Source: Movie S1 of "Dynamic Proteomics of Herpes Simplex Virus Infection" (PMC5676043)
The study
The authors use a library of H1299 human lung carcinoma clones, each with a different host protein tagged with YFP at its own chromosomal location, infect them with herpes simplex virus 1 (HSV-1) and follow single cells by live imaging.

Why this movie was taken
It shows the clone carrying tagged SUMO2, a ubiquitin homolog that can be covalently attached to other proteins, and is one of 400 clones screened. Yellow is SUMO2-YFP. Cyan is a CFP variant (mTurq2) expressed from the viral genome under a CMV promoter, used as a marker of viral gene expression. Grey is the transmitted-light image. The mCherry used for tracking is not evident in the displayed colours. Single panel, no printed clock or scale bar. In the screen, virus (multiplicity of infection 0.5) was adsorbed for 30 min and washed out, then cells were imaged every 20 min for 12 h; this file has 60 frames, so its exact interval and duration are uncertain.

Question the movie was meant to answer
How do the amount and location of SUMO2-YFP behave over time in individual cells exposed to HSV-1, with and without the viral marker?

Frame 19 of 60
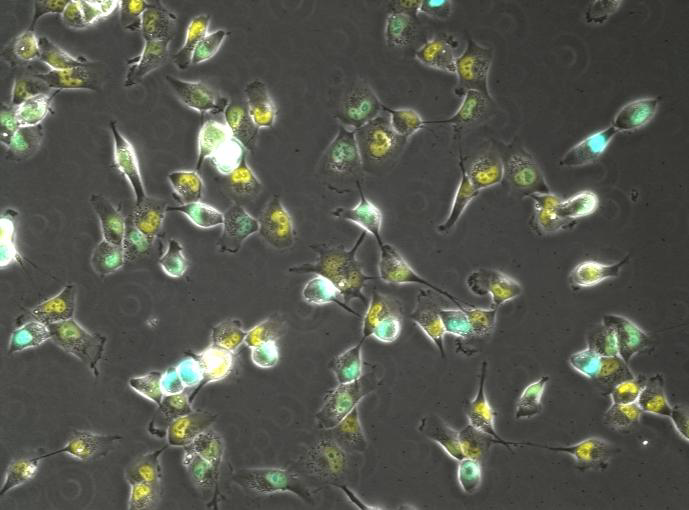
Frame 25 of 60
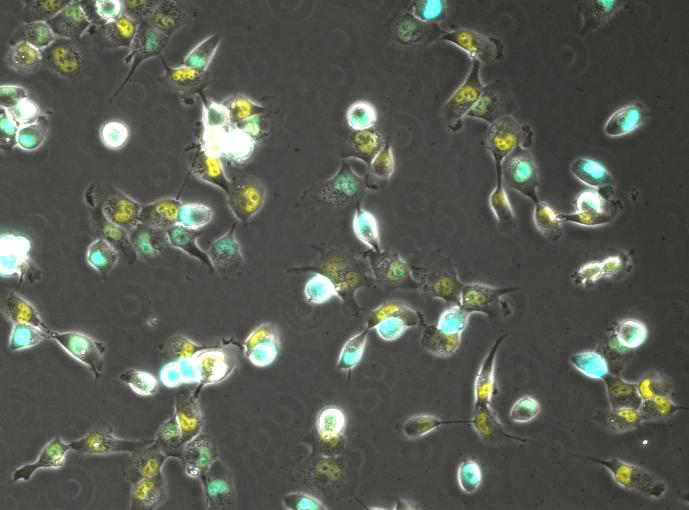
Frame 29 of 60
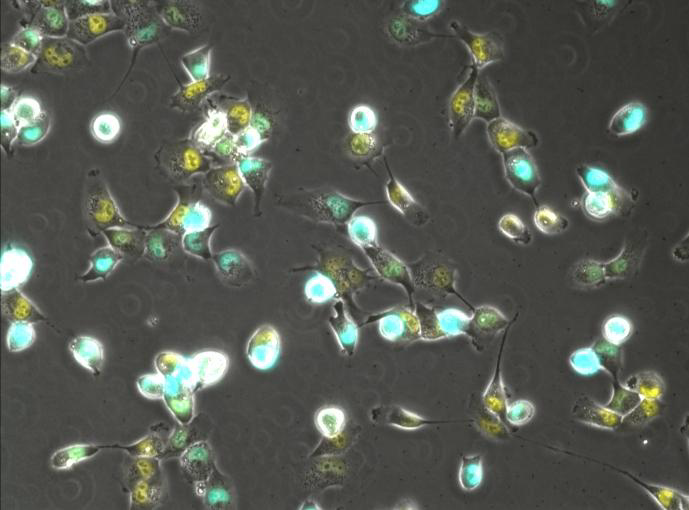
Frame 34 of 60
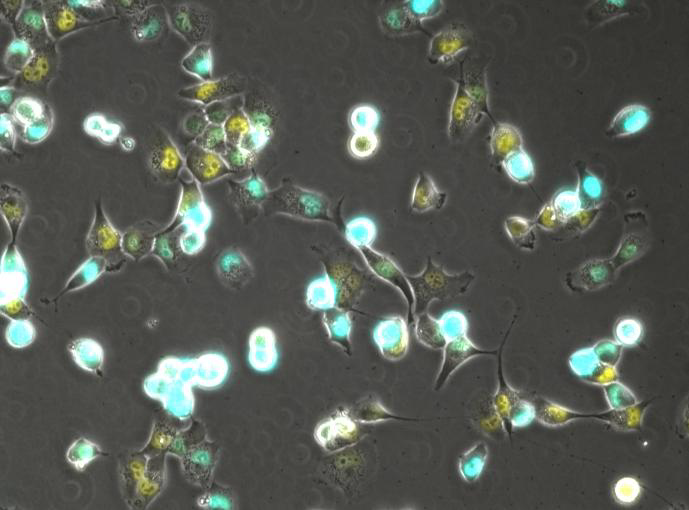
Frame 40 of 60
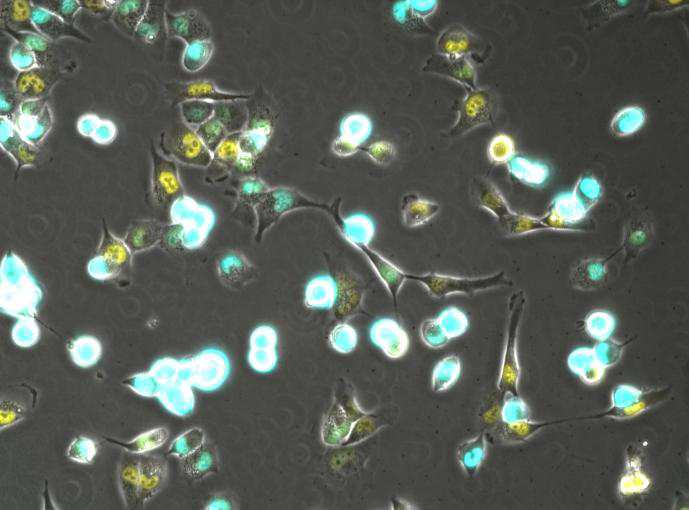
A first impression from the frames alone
Rounding lasting about ten frames before the cell becomes lobed and respreads, possibly a delayed or multipolar mitosis in a weakly infected cell. Seen: a cell with a slight marker tint is round by about frame 21 and stays round to about frame 29. It becomes lobed at frames 31-33, then respreads. At frame 40 three phase-bright boundaries meet in a Y, and by frame 44 a large flat area with patchy, weakly marked nuclear signal lies there. Other divisions in the movie finish within about two to four frames. Inference: early viral expression may have prolonged mitosis, with slippage or a three-way split giving large flat products. Established: in other work HSV-1 ICP0 degrades centromere proteins and can stall mitosis. The pre-existing flat neighbour could supply the third compartment, and plain retraction followed by respreading is possible.

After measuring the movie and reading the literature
Infected cell stalls dividing, ends with two nuclei
One herpes-infected cell (1 of 6 marked dividing cells counted in this movie) stayed round about twelve frames, against one to four in nine unmarked ones, pinched in two, and then apparently became one flat cell with two nuclei while its viral marker stopped rising.

What cannot be tested comes first. There is no chromatin, membrane or spindle channel, and no uninfected or ICP0-null movie. Mitosis, shared cytoplasm and viral cause are inferred.

The first reader saw a weakly infected cell that stayed round about ten frames, became lobed and respread. In 1 of 1 cell examined at every frame this is real, and its ending is clearer than the reader could tell. The cell has one nucleus and begins to show marker at frames 14-16. It is round from 21 to 32, about twelve frames. At 33-35 it forms two lobes, both with marker. One spreads from 36, the other at 40. From about 42 to 60 two nuclei lie in one outline with no visible border. Delayed mitosis with failed cytokinesis is the best reading, about 75%. The Y at frame 40 is a junction with two old yellow neighbours, so the three-way split is rejected.

The marker climbs to about 10,900-11,700 units by frames 20-22, then stands at 9,200-10,400 summed over both nuclei at 46-57. The source paper already plots this: 70% of infected dividers make no more CFP. It says nothing, in what I read, about mitotic length or completion.

Do marked cells stay round longer? In this movie, six marked cells took 3-12 frames and nine unmarked 1-4. Dropping the target and a doubtful edge cell leaves p=0.016. In the RPAP3 movie, eight marked took 3-16 and nine unmarked 2-10, p=0.017. But in the SLTM and YTHDC1 movies three marked cells took 3-4 frames and six unmarked had a median of 5.5, the opposite direction. Counts were unblinded and partial, and marked cells were found partly from long tracks. Four of 24 unmarked cells had six or more round frames. One of them carried SLTM foci, which the paper shows before CFP, so it may be infected, but that is hindsight.

Cells ending unsplit: 1 of 6 marked here, 3 of 8 in RPAP3, 1 of 1 in SLTM, against 0 of 9, 0 of 9 and 1 of 3 unmarked. Two clear nuclei were resolved only in the target.

The biology is largely expected. PMC3447814 states that cells expressing ICP0 before mitosis stall and then divide prematurely without segregating chromosomes. ICP0 also dismantles microtubules. The primary 1999 papers were unavailable. What may remain is modest: some infected 'dividers' with a stalled reporter may be failed divisions. Rescoring the authors' mCherry tracks for nuclei per cell and mitotic length, with wild-type and ICP0-null virus, would decide it.

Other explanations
Slippage with a lobed or micronucleated nucleus and no true cleavage: 12% for the target. For: patchy nuclei. Against: two round lobes at 33-39. S2 cells (202,134) and (450,117) fit it better.

Complete division, two daughters tightly abutting: 10%. For: phase contrast can miss a thin border. Against: none seen over frames 42-60 while the nuclei move.

Three-way split: under 3%; two marked lobes, other arms of the Y are old cells.

Retraction and respreading without mitosis: under 3%; one nucleus became two.

Not caused by infection (light damage, tumour-line mitotic error, slow cells): about 40%, an independent question from the four above. For: unmarked long cells in S2 and S3, including S2 (249,489) at 10 frames and S3 (263,472) at 8, which both went on to separate into two; reversed direction in S3+S4. Against: S1 and S2.

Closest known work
Nearest opened: PMC3447814 (passages). It states that cells expressing ICP0 before mitosis stall in early mitosis and eventually suffer premature cell division without chromosome segregation, giving aneuploidy, citing Everett 1999 and Lomonte and Everett 1999. Same: stall, then abnormal division. Left as new: a tracked living cell whose two lobes come back into one outline with two near-equal nuclei, alongside a marker plateau.

PMC1171241 and PMC112980 (those 1999 papers): tried, not in the open collection; they may already show it.

PMC2882321 (passages opened): ICP0 dismantles microtubules, with nocodazole-like failure of chromosome alignment; no live division outcome in the passages read.

PMC5676043 (source): reporter stops after division; no mitotic timing or cytokinesis failure.

PMC4936369 and PMC6715697 (abstracts only): Salmonella causes binucleation and Toxoplasma causes cytokinesis failure; different pathogens.

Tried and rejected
Three-way split: rejected by tracing the yellow neighbours. S1 cell near (207,125) with a heart shape at frame 30: looked three-way, but one of three green cells came from an earlier division. Automatic bright-blob tracks: they merge cells and include elongated or dying ones, so used only to find candidates. Colour separation during rounding: too blocky and saturated to read chromosomes. S3 (263,472): suspected of re-fusing, but the larger view shows two separate cells. A movie-wide claim that marked cells round longer: dropped, because S3+S4 go the other way. Splices or drift: none noticed by eye, neighbours stay continuous.

